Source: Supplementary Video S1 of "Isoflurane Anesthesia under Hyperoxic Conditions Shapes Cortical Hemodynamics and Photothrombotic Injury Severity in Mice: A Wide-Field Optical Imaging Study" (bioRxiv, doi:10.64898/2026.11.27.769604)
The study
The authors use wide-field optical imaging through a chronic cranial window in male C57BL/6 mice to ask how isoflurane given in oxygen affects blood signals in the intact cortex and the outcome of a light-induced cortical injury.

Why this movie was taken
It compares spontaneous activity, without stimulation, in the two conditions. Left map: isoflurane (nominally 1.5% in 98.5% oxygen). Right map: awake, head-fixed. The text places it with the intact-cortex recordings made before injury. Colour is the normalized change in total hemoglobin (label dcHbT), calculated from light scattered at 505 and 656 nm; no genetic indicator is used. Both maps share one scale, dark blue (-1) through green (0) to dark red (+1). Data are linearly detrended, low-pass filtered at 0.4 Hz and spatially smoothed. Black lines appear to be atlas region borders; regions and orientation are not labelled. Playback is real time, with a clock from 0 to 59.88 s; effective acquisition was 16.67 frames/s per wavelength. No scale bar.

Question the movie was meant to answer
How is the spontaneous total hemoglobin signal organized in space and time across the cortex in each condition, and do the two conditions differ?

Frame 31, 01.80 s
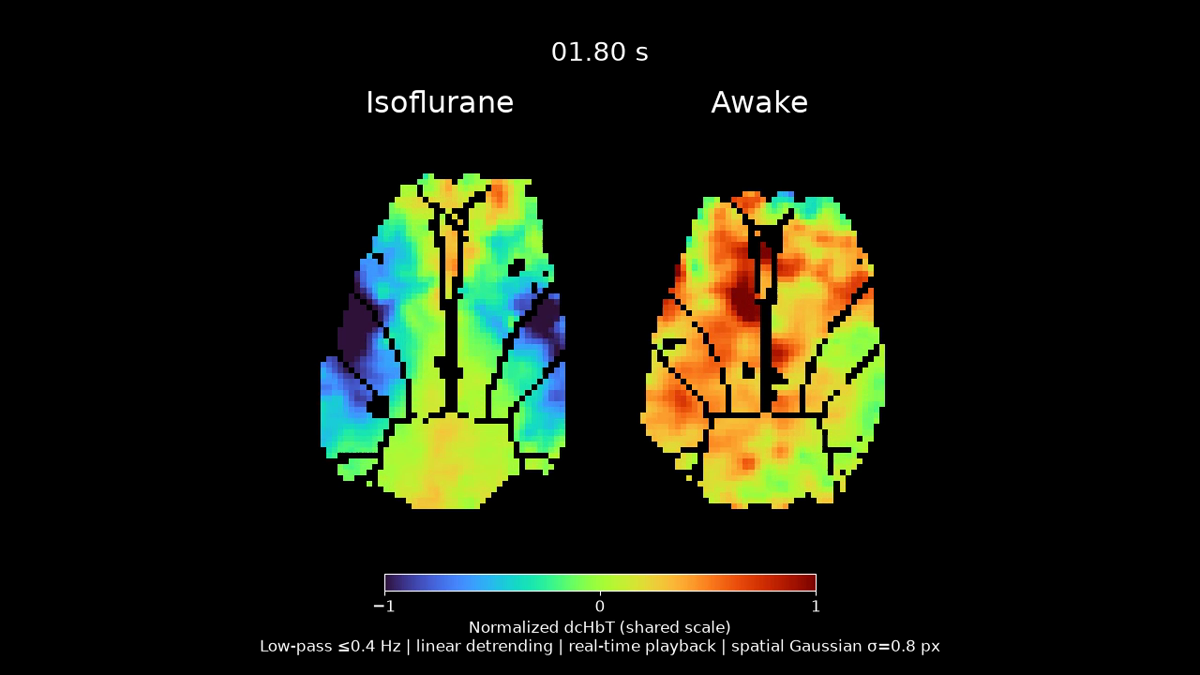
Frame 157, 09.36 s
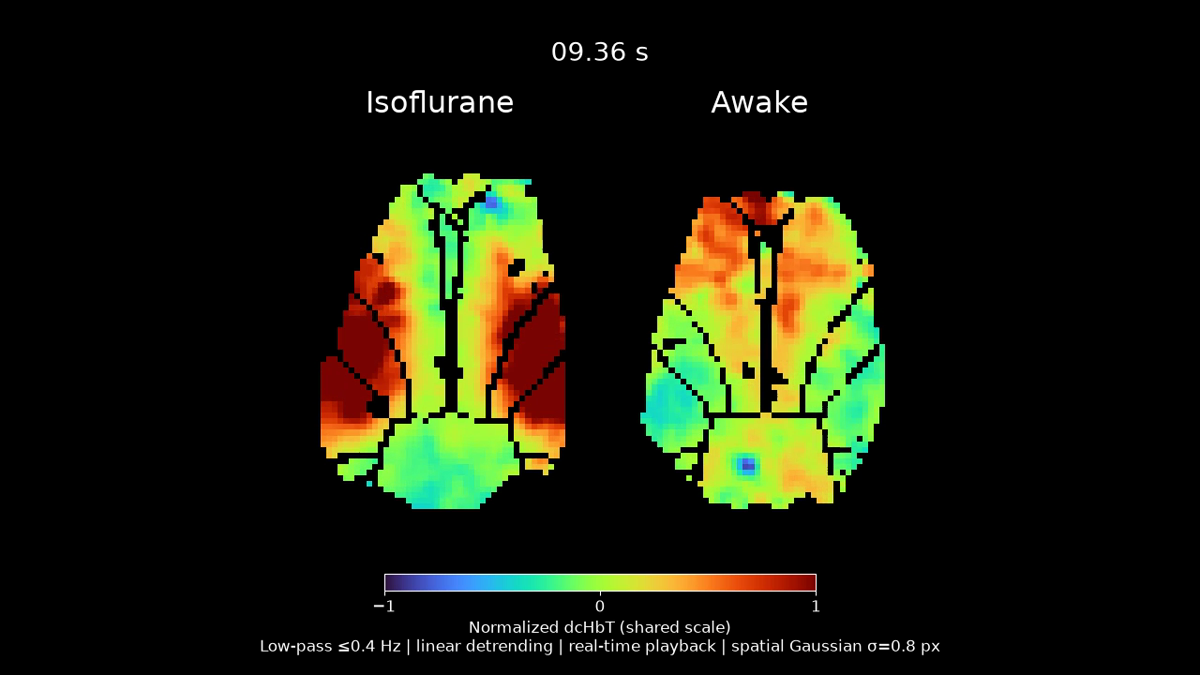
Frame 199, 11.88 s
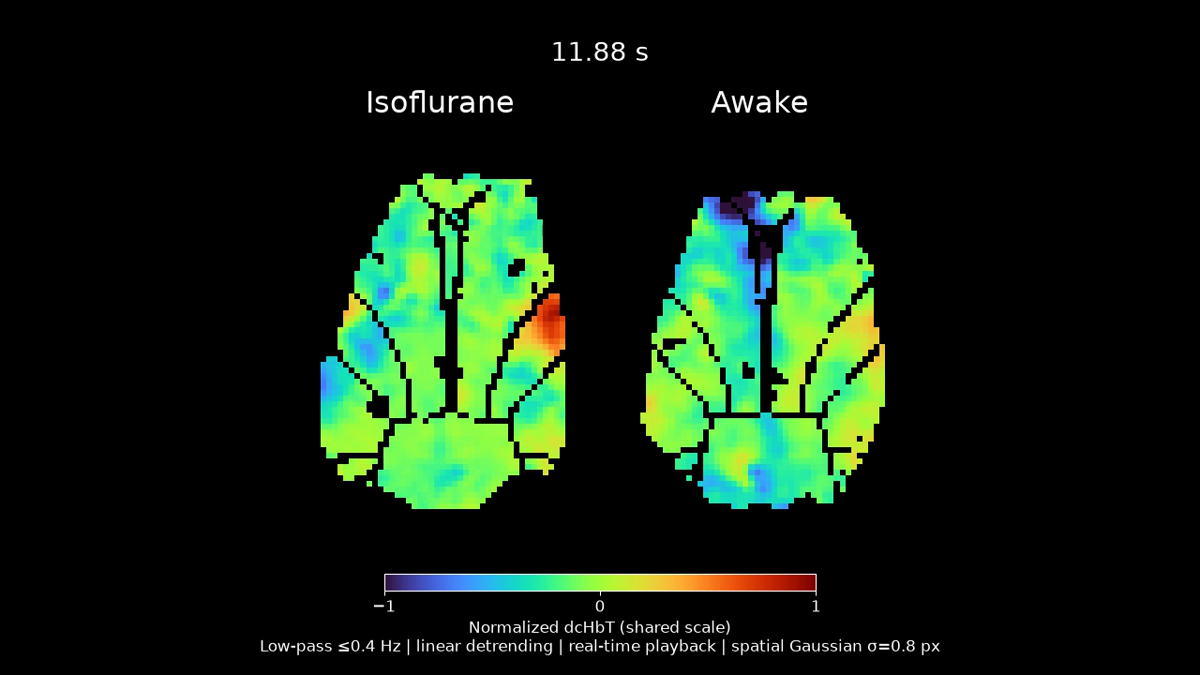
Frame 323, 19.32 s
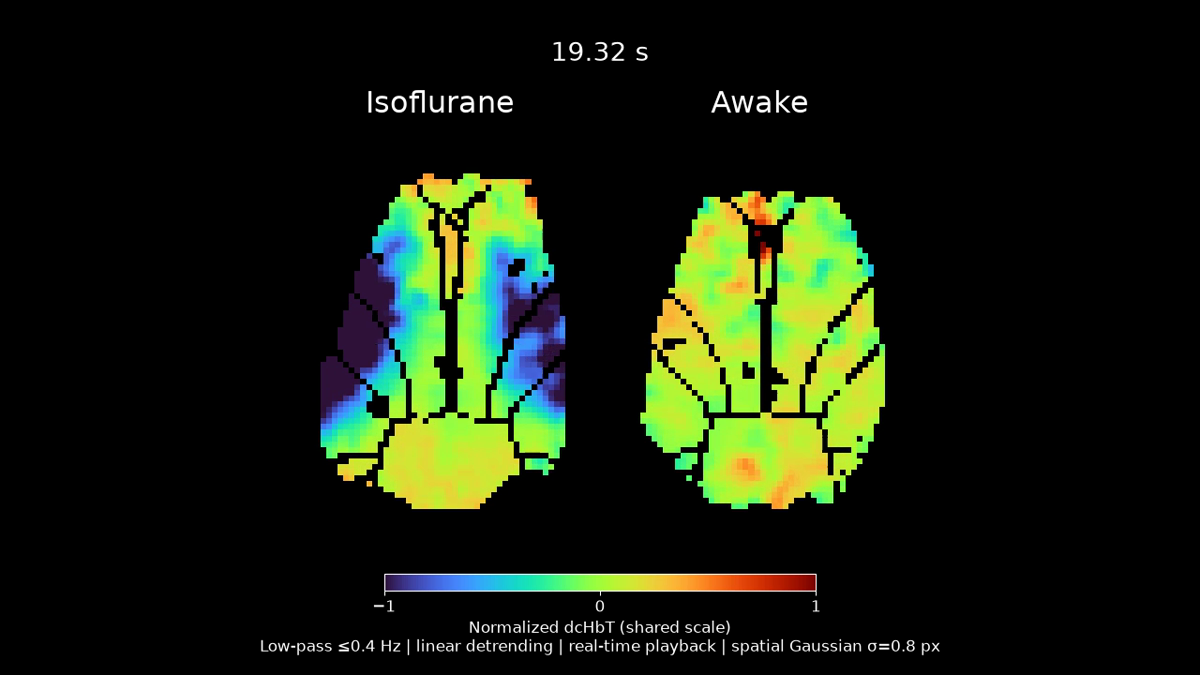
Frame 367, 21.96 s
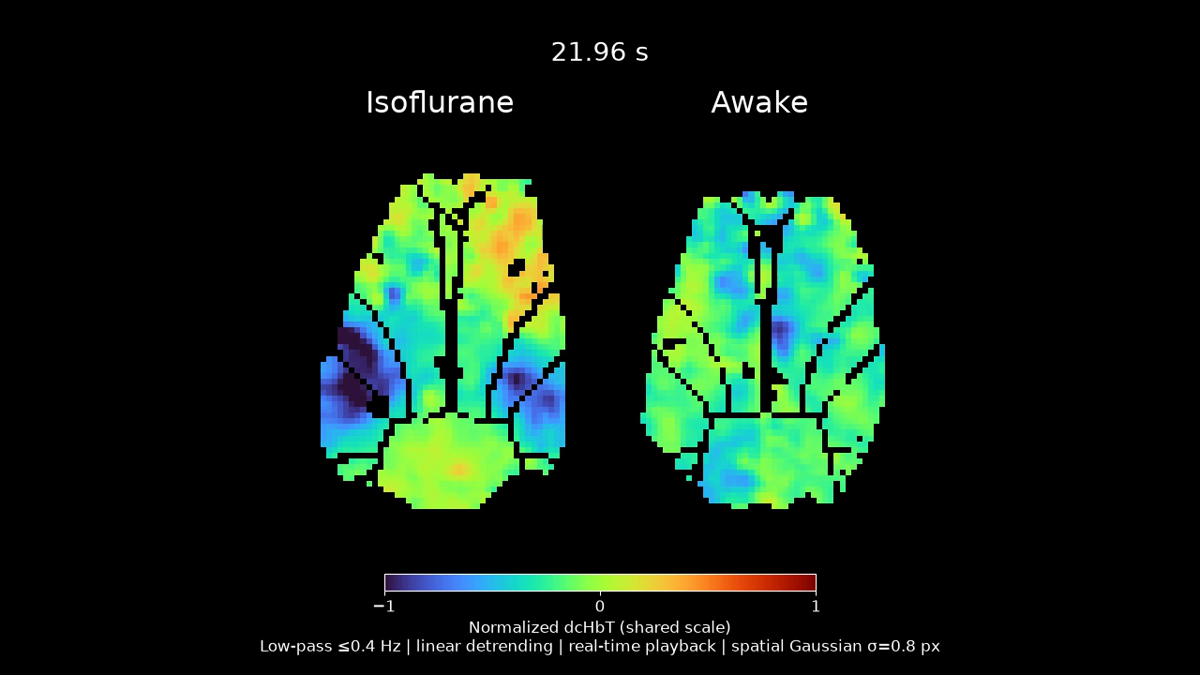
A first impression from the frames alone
A slow seesaw between near and far lateral zones, switching about every 20 s beneath the fast swings. Frames: the sign of the near-minus-far volume difference tends to hold for long stretches while the fast swings run on top. The near zone is higher in most frames from about 2 to 9 s (6.84, 8.52 s). The far zone or rim is higher from about 12 to 29.5 s (15.36, 17.04, 21.96, 25.68, 27.36 s). The near zone is higher again from about 31.7 to 53 s (37.68, 39.36, 44.40, 47.64, 51.36 s). The far zone is higher from about 54.7 s to the end (56.40, 58.08, 58.92 s). When both zones clip together (10.32, 20.52 s) the sign cannot be read. My notes described single zone splits but missed this ordering, which would be near 0.025 Hz. Inference: blood may shift slowly between neighbouring arterial territories, arteriolar tone may have an ultraslow rhythm, or slow drift in burst origin may favour one zone. Slow tilt or drift of curved cortex would also give a two-sided pattern. Only about one and a half cycles are seen.

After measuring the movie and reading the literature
Slow front-back blood volume seesaw under isoflurane anesthesia
In one minute of recording from one anesthetized mouse, blood volume in the side cortex tips slowly between a front zone and a back zone in both hemispheres while faster swings run together in both; a regular rhythm and a cause are not shown.

The tests that would settle this finding could not be run: the paper has one movie, with one anesthetized mouse for 60 s, and no motion, pressure, vessel or neural data. What follows holds for that recording only.

Under isoflurane, blood volume rises and falls together along the lateral cortex of both hemispheres. The first reader suspected a slower pattern beneath: the zone beside the retrosplenial territory and the zone further forward taking turns at being higher. I recovered the displayed values from the colour bar and the pattern is there. The back-minus-front difference has the stated sign in 4 of 4 long windows and agrees between hemispheres (r=0.90). The first switch falls at 15.4 s, not 12 s, and short reversals interrupt the stretches.

About 77% of the difference lies below 0.042 Hz, against under 2% of the zones' mean. Principal component analysis without zones gives the same split: a common swing, then a mirror-symmetric front-back dipole with 79% slow power. This survives removal of saturated pixels and record ends. Left-right and lateral-medial contrasts are not slow in this way, but a weaker midline front-back contrast is.

A rhythm is not shown. Only about 1.6 cycles exist, and steep red noise gives as much slow power a quarter of the time. The awake panel has a weaker front-back mode, so isoflurane is not required.

The cause is untested. The offset looks mostly added to the swings, since running swing size does not follow it. Yet the difference leans with the common signal in the direction that shifting bursts would give, in 5 of 5 windows. Compact lateral foci argue against head pitch; the midline contrast keeps it open. The slow phase turns gradually from back to front, so drift is as possible as a standing seesaw.

The paper does not report it. Its spectra start at 0.05 Hz and treat regions singly. Its group correlations between motor and somatosensory areas are positive, which does not support antiphase but, being broadband, could hide it. The text mentions bilateral episodes and retrosplenial opposition only. The nearest paper I opened, White 2011, found frontal/cingulate cortex opposed to sensory cortex as the leading infraslow mode in anesthetized mice, after global signal regression. I read this as one instance of that known kind (about 50%). What is left as new is its separation by time scale from the common isoflurane swing, seen once. Longer recordings in several mice would decide it.

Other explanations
1. Ultraslow vasomotion or exchange between arterial territories (about 20%). For: a purely hemodynamic, bilateral, mostly additive offset. Against: no vessel-shaped border in the PC2 map. Untestable without angiogram or pressure.
2. Wandering of where anesthetic bursts are strongest (about 12%). For: burst onset sites shift under isoflurane in rats; the slope of D on the common signal is positive in all 3 near-high windows (+0.39, +0.45, +0.51) and negative in both far-high windows (-0.12, -0.41). Against: the continuous gain ratio does not follow slow D, though in the awake panel it does (r=0.54, no circular shift as large).
3. Motion, pitch tilt, illumination or display (about 10%). For: pitch is front-back and left-right symmetric, the midline contrast follows D (r=0.82), and neither registration shifts nor single-wavelength images are available. Against: PC2 is 3.2 times stronger laterally than near midline, has compact lateral foci, correlates only 0.54 with row, no frame jumps, not due to clipping. Global-signal removal is unlikely: the map mean still varies (sd 0.16) and Methods state none for spectral and connectivity data.
4. Other or unresolved (about 8%). Separately, aperiodic red noise rather than a rhythm is compatible with any of these and is not excluded.

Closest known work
Nearest opened: PMC3024435 (White 2011). Anesthetized mice, optical HbO2, 0.009-0.08 Hz; first singular vector is a very strong frontal/cingulate network anticorrelated with bilateral sensory areas. Same: bilateral front versus sensory antiphase in infraslow blood signal. Differs: global signal regression (which enforces anticorrelation), no faster common swing compared, correlation map rather than time course, more medial frontal areas. Left as new: only the separation by time scale from the common isoflurane swing without stated global regression, in one recording.
PMC5648115 (opened): front-back anticorrelated structure under ketamine/xylazine, but in 0.4-4 Hz calcium.
PMC7869084 (opened): mouse fMRI quasi-periodic patterns, one 9 s long that reverses; BOLD, shorter, lateral cortical versus default-mode-like networks.
PMC7835516 (opened): shifting burst onset under isoflurane, rat calcium, sub-second.
PMC12159494 (opened): travelling hemodynamic waves near 0.1 Hz, inflamed rat cortex.
Matsui 2016 and Mitra 2018, cited by the source, were not read (a check closed; a check was a different paper), so overlap with them is open.

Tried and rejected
Clipping as cause (low-clip pixels agree). Filter edges (2-s trim agrees). Zone choice alone (PCA without zones agrees). Every contrast being slow (lateral-medial and left-right are not, but midline front-back is). Repeated or spliced frames (none). An isoflurane-only claim (awake panel has a weaker front-back mode). A fixed 20-s switch (stretches of 13, 17, 22 s; red noise suffices). Burst-strength drift is weakened, not excluded. Motion is weakened, not excluded.

